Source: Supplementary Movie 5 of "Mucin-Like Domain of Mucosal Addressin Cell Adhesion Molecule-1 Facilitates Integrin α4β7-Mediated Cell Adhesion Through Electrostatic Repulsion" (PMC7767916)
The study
The authors use a flow chamber to test how negative charge around MAdCAM-1, a ligand of integrin α4β7, and its mucin-like domain affect adhesion of cells carrying α4β7.

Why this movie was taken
It is one of five movies comparing coatings and antibody treatments. Human 293T cells stably expressing α4β7 were pre-treated with the α4β7 blocking antibody Act-1 (10 μg/ml, 10 min, 37°C), then infused over a dish coated with heparan sulfate (HS, 100 μg/ml; supplies negative charge) and MAdCAM-1 (25 μg/ml), in 1 mM Ca2+/Mg2+. Other movies show HS alone, or MAdCAM-1 with or without HS after control IgG or Act-1. Single greyscale panel; no fluorescent marker is described. Protocol: 30 s at 0.3 dyn/cm2, 10 s at 0.4, then 1 to 32 dyn/cm2, doubling every 10 s. Which part is shown, the frame interval, scale and flow direction are not stated.

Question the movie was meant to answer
How do the antibody-treated cells behave on the coated surface under flow, and does any cell roll or stay attached?

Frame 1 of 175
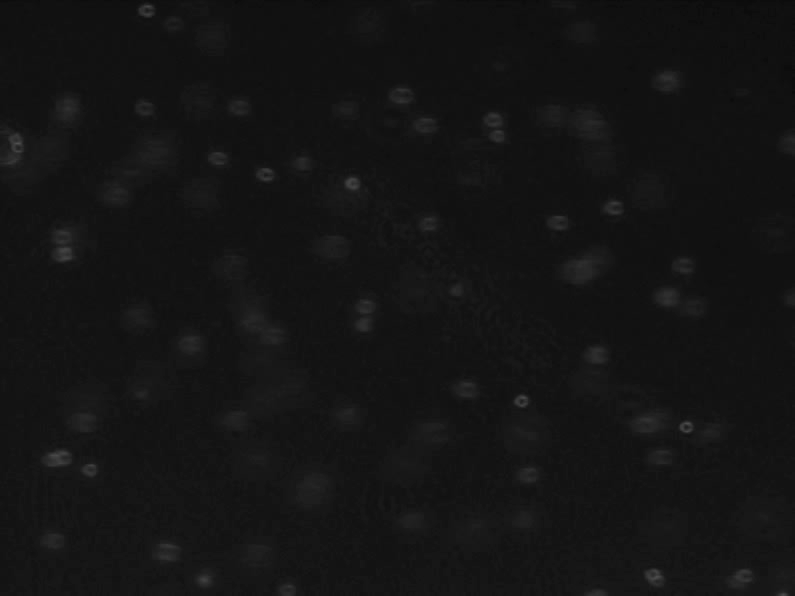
These are suspended human 293T cells carrying integrin α4β7 over a dish coated with MAdCAM-1 and heparan sulfate. On lymphocytes, α4β7 lets cells leave the bloodstream in gut venules: it binds the outer immunoglobulin domains of MAdCAM-1, forming short-lived bonds that support rolling or longer-lived ones that arrest the cell, depending on integrin conformation. The 293T line isolates that one receptor-ligand pair. Here Act-1 should already occupy α4β7 and block MAdCAM-1 binding, while heparan sulfate supplies the negative charge whose influence on adhesion is being tested. The experiment asks whether any grip survives the block, through residual free integrin or α4β7-independent sticking to the coating, as drag on the cells rises.

At this moment, the cells are rounded and scattered, mostly single with a few touching pairs. They lie at different depths: some have crisp ring-like outlines, probably near the focal plane, while many are diffuse and probably suspended above or below it. Several outlines are drawn out along a shared axis, suggesting that these cells are being carried by flow during the exposure. The compact, sharp cells could be slower or attached, but one frame cannot separate contact from passage; only cells holding position or creeping along the surface would show adhesion.

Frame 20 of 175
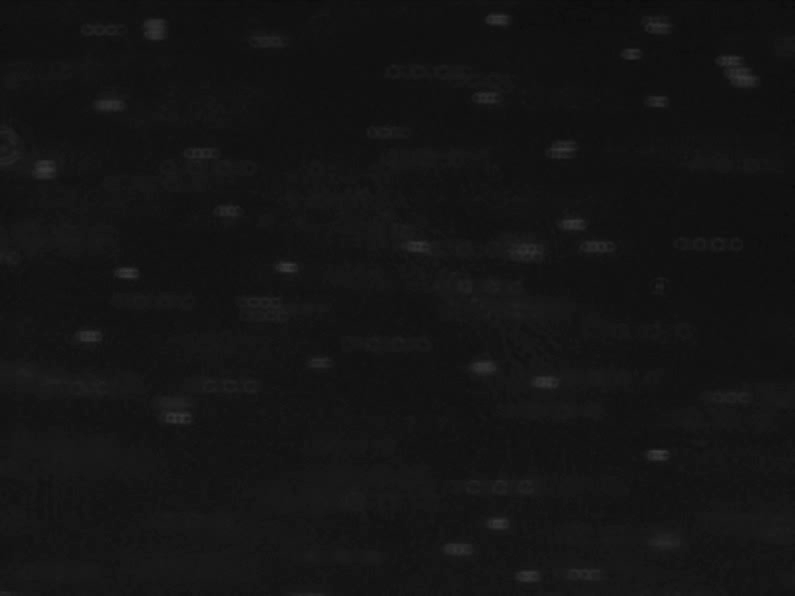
Flow now carries the cells across the coating, and none shows firm adhesion. At the start they were barely drawn out and hardly moving, so flow had just begun. Within a few frames the suspension was streaming along one axis, and none of the crisp cells from the first frame, which I had flagged as possibly attached, kept its place. A faint ring at the field's edge, larger than the cells, stays fixed and is probably a mark.

One small, faint object behaves differently. From about frame 13 it travels along a straight lane at roughly 6% of the field per frame, less than half the pace of the slowest compact cells, slows further, and stands still by frame 20. Such slow travel implies that it touches the surface. It could be a cell rolling to arrest, but it is fainter than even the smeared, moving cells, whereas a cell at rest should look brighter, so debris or a cell remnant is likelier.

Each row of overlapping rings is probably one cell recorded at successive positions, so ring spacing indicates speed. Closely spaced, crisp rows fit slow cells near the wall; long, diffuse streaks fit faster cells deeper in the stream. Slow cells become more numerous after an early sparse phase, probably through settling or fresh arrivals.

This fits Act-1 blocking α4β7, with heparan sulfate adding no obvious lasting grip, although brief tethers cannot be excluded.

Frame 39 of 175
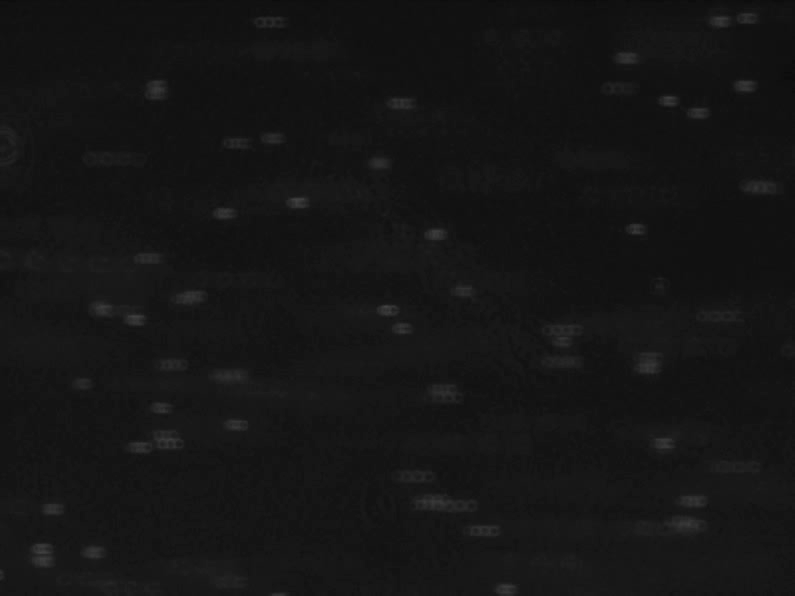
The Act-1-treated cells keep sweeping over the coating without being held, even as more of them seem to travel close to it. By now there are more compact, closely spaced ring rows and fewer long, diffuse streaks. Settling probably explains this, since sinking cells enter the slower fluid near the wall, and it should give the integrin more chances to meet MAdCAM-1.

Some distinctive pairs can be followed. Each travels roughly half the field in three frames, with neighbours keeping their spacing and pairs showing no obvious tumbling. Rolling through bonds that form and break would usually be slower and jerkier, so this looks like free drift; small speed differences between cells probably reflect height. Tethers shorter than a frame could still be missed.

The small object that crept to a halt by the start of this interval has not moved since, while cells stream past it. It shows that something can lodge on this coating at low flow, but it remains much fainter than a resting cell should be, and its hold does not by itself show α4β7 binding.

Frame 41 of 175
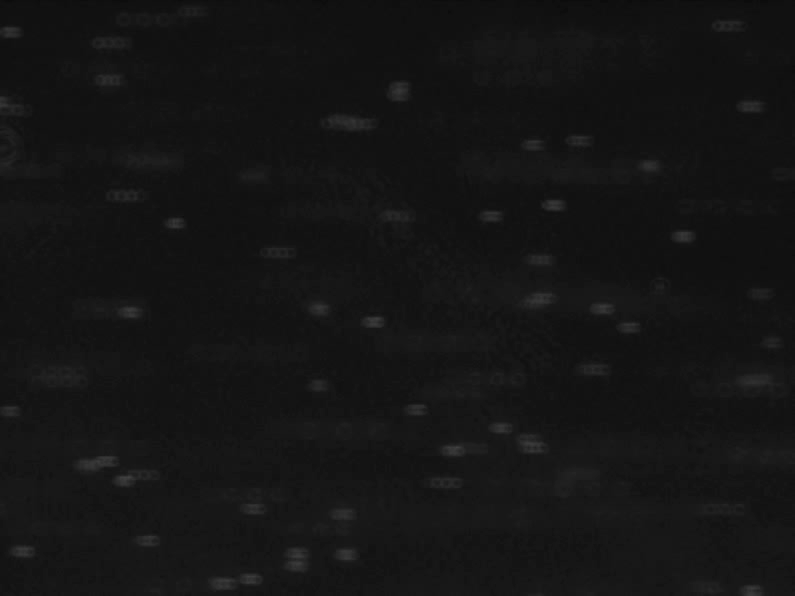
The Act-1-treated cells are still being carried freely, and none of those that can be followed stops or creeps over the coating. Compact cells move about a third of the field in two frames. Two paired cells lying abreast across the flow stay abreast; if one had gripped MAdCAM-1 for long, its partner should have swung around it or pulled ahead.

Single cells now support the earlier reading of ring spacing: cells with widely spaced rings travel up to about one and a half times as far as compact neighbours, and one such group pulls away from a compact cell just behind it. That graded spread in speed fits different heights in the shear flow better than bond-by-bond rolling. Many cells advance slightly farther in the second step, a shared change that points to flow or frame timing rather than bonds releasing. The faint cell-sized object has not moved, so it remains unexplained.

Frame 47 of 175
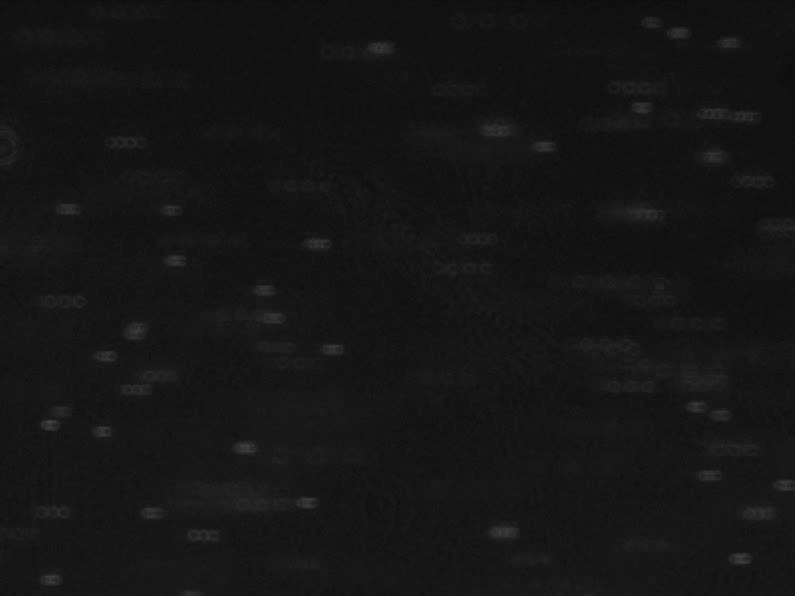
Drag, not adhesion, still sets the motion of the Act-1-treated cells: every cell I can follow keeps moving until it leaves the field. One compact cell covers nearly three-quarters of the field in five frames, without a pause and at about its earlier speed, so the shear stress has probably not stepped up. Neighbouring cells alternate shorter and longer advances together. That replaces the simple "farther second step" of my last note and points to pulsing flow or uneven frame timing, because bonds would break independently in each cell.

The cells also change places as free particles would. A faster cell nearly catches a compact one in its lane. In a second pair, abreast for three frames, one cell then pulls ahead while its partner keeps the pace of other slow cells; it probably rose into faster fluid or was nudged by a passing cell, rather than its partner being held.

This fits an effective α4β7 block, though very brief tethers could escape detection. The fixed cell-sized object remains unexplained.

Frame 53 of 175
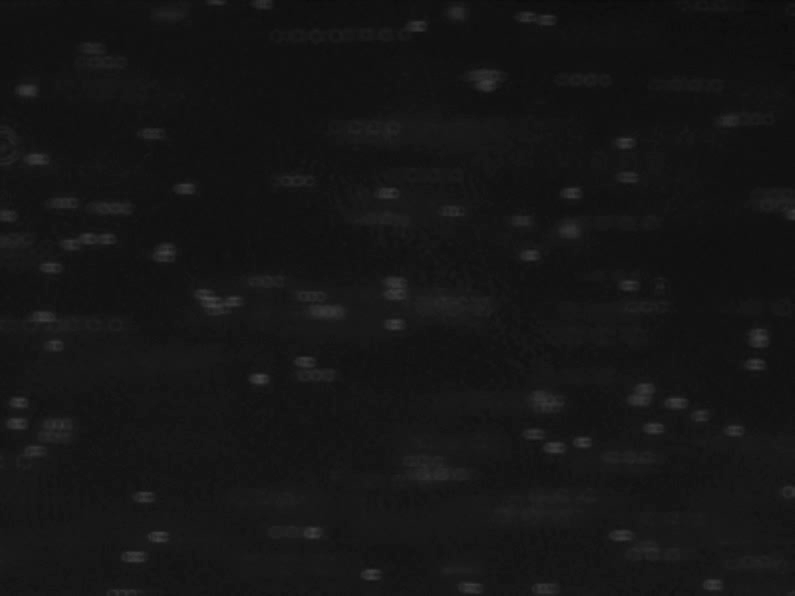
Cells arrive over the coating in greater numbers, yet none of those I can follow is caught. The field holds clearly more compact cells than six frames ago, through settling, a denser part of the infused suspension, or both. More contact chances without a single arrest strengthens the case that Act-1 blocks α4β7 and that heparan sulfate adds no lasting grip.

One doublet makes the point well: it crosses about four-fifths of the field in six nearly even steps, still lying across the flow. A grip by one partner should have slowed or turned it. Its cells hold together, probably through cell–cell contact, while neither holds the MAdCAM-1 surface.

A blurred cluster passes at nearly twice the doublet's speed, as expected higher in the shear flow, while two diffuse cells drift apart. Neighbouring compact cells again lengthen and shorten their steps together, with no sustained acceleration, so shear stress has probably not stepped up. The faint fixed object is unchanged.

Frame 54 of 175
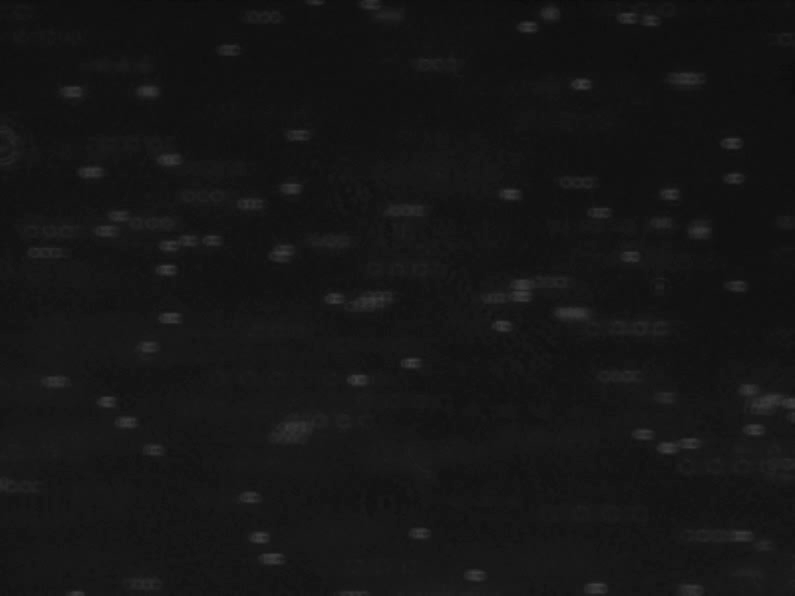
The Act-1-treated cells are still being carried freely over the coating, and none of those I can follow is caught. Many compact cells, probably those nearest the wall, share almost the same speed, each advancing about an eighth of the field. Rolling on α4β7–MAdCAM-1 bonds would probably scatter these speeds and leave some cells lagging, so this common pace fits drag alone. A few diffuse, drawn-out cells go about twice as far, as expected higher in the stream.

A stacked pair starts level with a single cell beside it and pulls slightly ahead while staying abreast. It may simply ride higher, and neither member is held back.

One compact cell passes the faint fixed object in the same lane without slowing or swerving. Because that object crept into place along the surface earlier, it is not a mark outside the flow; the cell probably passed above it, or the object is too small to obstruct a near-wall neighbour. Either way, this compact cell was travelling clear of firm contact with the coating.

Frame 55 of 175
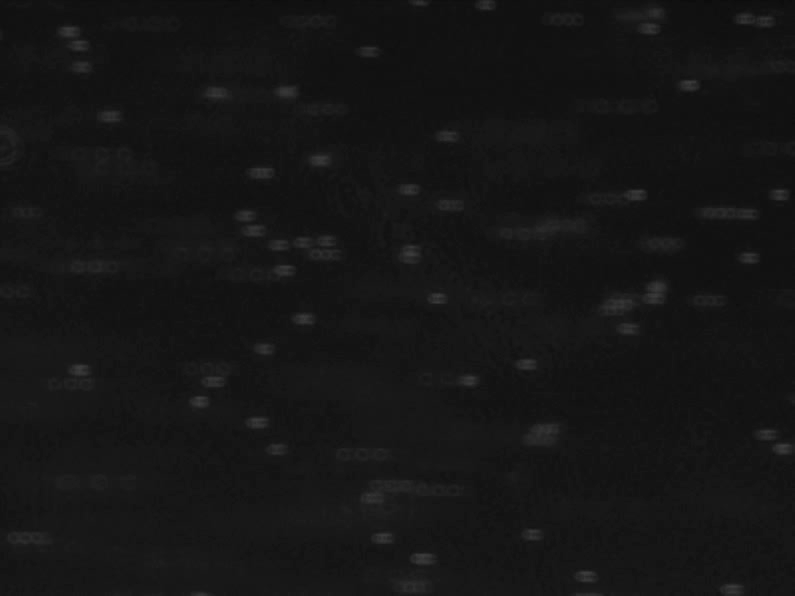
Flow still carries every Act-1-treated cell I can match between frames, and none arrests on the MAdCAM-1/heparan sulfate coating. Compact cells typically advance about a sixth of the field, farther than in the last interval. Their step again lengthens broadly across the field, fitting pulsing flow or uneven frame timing rather than separate bond ruptures.

My last note overstated their common pace: compact cells now advance from about an eighth to a fifth of the field. One cell overtakes the slowest compact cell in a neighbouring lane. Different heights in the shear flow can explain this; brief drag from residual bonds on the slow cell cannot be excluded, but it never stops.

Two multicellular clusters travel about twice the typical distance, still together, so their cell–cell contacts probably withstand this flow while they ride higher up. A stacked pair reaches the faint fixed object and overlaps it, still side by side; the next frame should show whether it is held there.

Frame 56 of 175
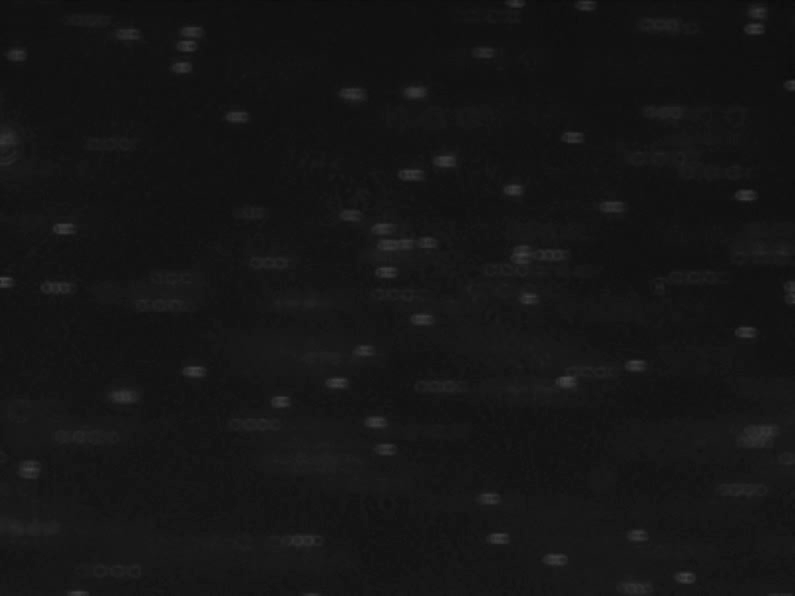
The stacked pair of Act-1-treated cells that overlapped the faint fixed object has moved straight on to the field's downstream edge, more than a sixth of the field in this interval and still abreast, so nothing there held it. The object itself stays put, so the pair probably passed above it. Every other cell I can match also advances, with no arrest.

A second stacked pair, nearer mid-field, advances about a seventh of the field. A more widely spaced cell that trailed it in the same lane goes about twice as far and emerges just ahead, without visibly deflecting either member. It probably passed over them, giving direct support for height in the shear flow as a source of different speeds.

Most compact cells again move about a seventh of the field, but the range runs from a tenth to a fifth. The slowest drops well behind a neighbour it had nearly been level with. Probably it lies closest to the wall; weak residual α4β7 bonds or nonspecific drag remain possible, but it neither pauses between these frames nor sticks.

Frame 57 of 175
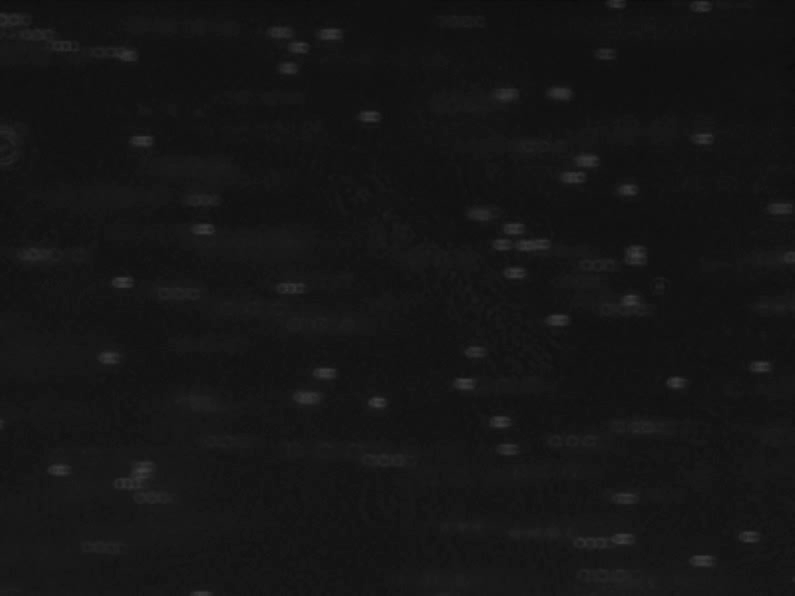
Drag still carries the Act-1-treated cells over the MAdCAM-1/heparan sulfate coating, and every compact cell I can match advances, with no arrest. Their typical step is about a sixth of the field, slightly longer than before. The slowest cover about an eighth, so even they show no visible hold, and a more diffuse cell covers nearly a quarter, closing fast on the slow cell ahead of it. Two stacked pairs lag modestly but stay together, with no partner held back enough to turn them.

A loose file of three cells shows that closeness alone need not mean attachment: the rear two were nearly touching, and now the front two are. Either the middle cell pulled forward or the rear one passed it, which small differences in height could explain.

A cell overlapping the large fixed ring at the upstream edge has also moved on at an ordinary pace, supporting its reading as a mark. Tethers shorter than a frame remain undetectable.

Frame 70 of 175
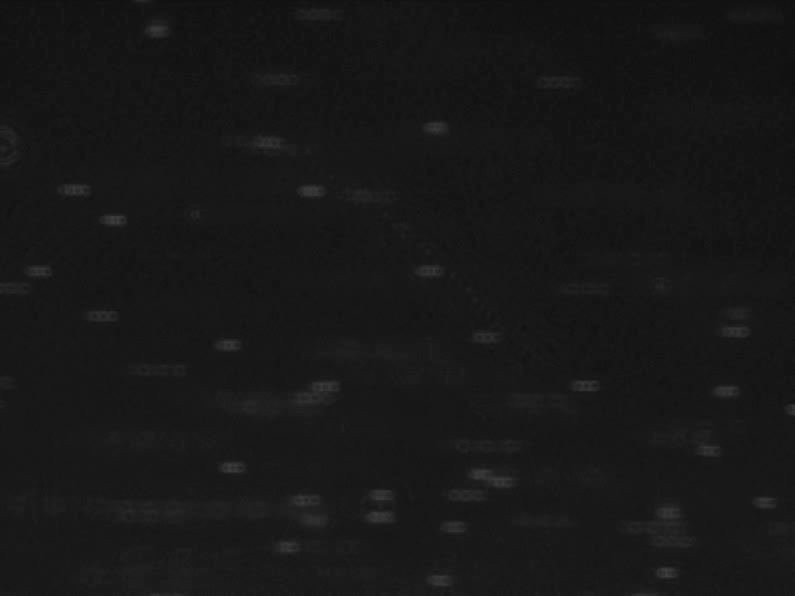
Drag on the Act-1-treated cells has probably risen. Compact cells, which crossed nearly 30% of the field in two frames at the start of this interval, cross about 38% by the end, and their successive rings have spread apart. The gain of roughly a third arrives abruptly between frames 62 and 63 and lasts, so it differs from the earlier alternating steps. It fits the planned rise from 0.3 to 0.4 dyn/cm2, although no shear value is shown. Cells near the wall speed up together, as free particles should; strong bonds to MAdCAM-1 would have left some behind.

A second small, faint ring now holds position on the upstream side, at a spot that was empty until about two frames after the speed jump, and it has stayed put since. It could be an arrested cell, held by residual α4β7 or nonspecific contact. But a cell at rest should look brighter than cells smeared by motion, and this one is fainter and slightly smaller than they are, like the object that lodged downstream earlier, so debris or a cell remnant is likelier. If it withstands further shear steps, that will show firm attachment, not which molecule holds it.

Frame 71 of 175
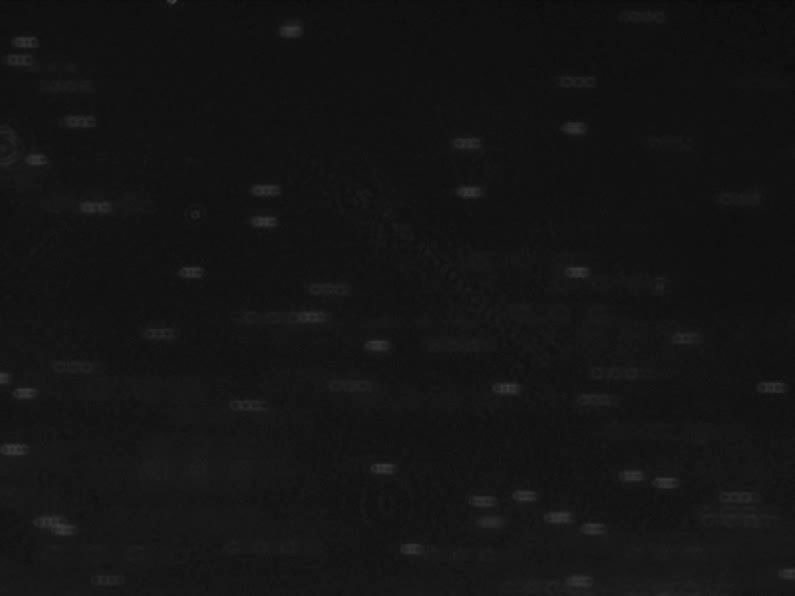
Drag still carries most Act-1-treated cells freely, but one cell appears to have been caught. At the field's lateral edge, cut by the border, a sharp, single bright spot now stands where nothing was visible one frame earlier. It is far brighter than any moving cell, as expected of a cell that holds still through the exposure. A compact cell was riding the same edge slightly upstream in the frame before; if it is the same cell, it advanced only about 4% of the field before stopping. One frame cannot show how long the hold lasts, or whether free α4β7 or nonspecific contact makes it.

Elsewhere the higher speed has held: most compact cells advance about a fifth of the field, ranging from about 15% to 25%, while cells with widely spaced rings go 35–40%, consistent with riding higher in the shear flow. Two cells that lay abreast separate, yet the slower one still moves about as far as other near-wall cells, so height explains this better than a tether.

The stationary ring on the upstream side persists, faint and with a fainter halo. A compact cell passes through or beside its position at an ordinary pace, without obvious deflection. That favours debris over an arrested cell, unless the moving cell passed above it.

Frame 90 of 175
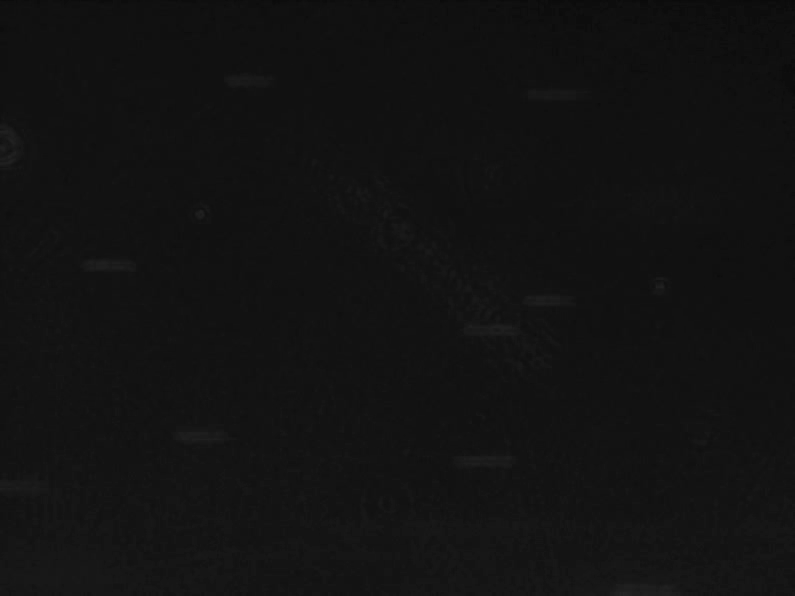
Drag has risen sharply, and the one Act-1-treated cell that had arrested at the field's edge has been torn off. That bright, sharp cell keeps its place through frame 82, twelve frames in all, shifting by a fraction of its width when a passing cell overlaps it. It is gone in frame 83, the same frame in which moving cells change from compact ring rows to streaks more than twice as long. Its hold therefore bore the gentler flow but not the stronger one. Bonds through the few α4β7 molecules left free by Act-1, or nonspecific contact, could both behave this way.

Travel per frame rose roughly two-and-a-half-fold, matching the planned step from 0.4 to 1 dyn/cm2, though no shear value is shown. The remaining streaks are similar in length, as expected for unbound cells near the wall. Cell numbers fall over the next several frames from dozens to under ten. Faster flow probably cleared the near-wall layer and left newcomers less time to settle; a thinner infused suspension could add to this.

The small, faint upstream ring stays, but shifts downstream by less than its own width around the step, while the other fixed objects hold still. Something loosely held on the surface, cell or particle, seems to feel the flow, but α4β7 binding is not shown.

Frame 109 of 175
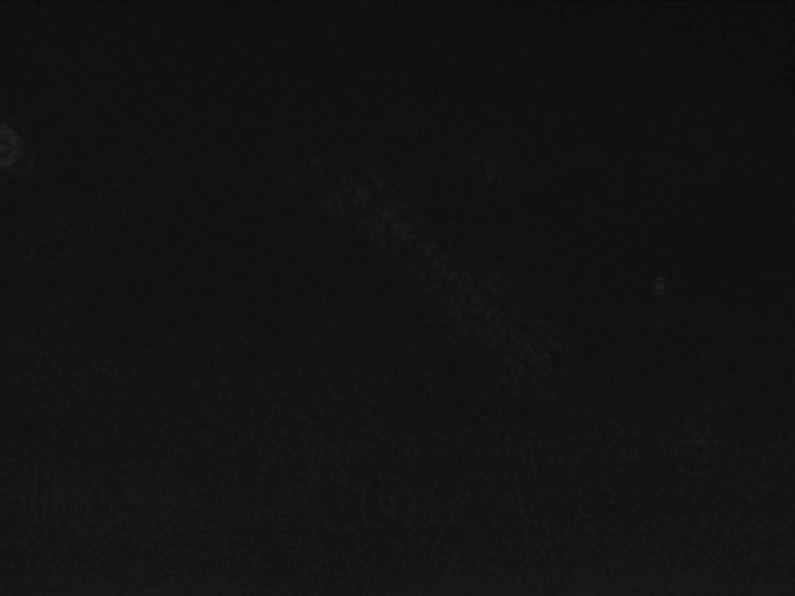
The small ring on the upstream side has let go or been swept away, and no Act-1-treated cell is visibly attached. It stays put at first, then from about frame 94 creeps downstream by about 6% of the field in five frames, at a fairly even pace once moving and looking slightly smeared, and is gone in the next frame. The sole clear passing cell during the creep covers nearly half the field in one frame, about as far as cells just after the last speed jump, so no obvious new shear step triggered it.

The creep is thus some thirty-five times slower than that free cell, which implies surface contact. A cell rolling or sliding on a few residual α4β7 bonds is possible, but nonspecific drag on a small particle fits equally well, and its faintness favours the particle.

Passing cells have almost vanished, probably because fast flow cleared the near-wall layer and prevents settling. The small downstream object does not move. If shear steps keep the 20-frame spacing of the two speed jumps, stress should have doubled to 2 dyn/cm2 within this interval, so its grip probably bore that too, but no passing cell confirms the step.

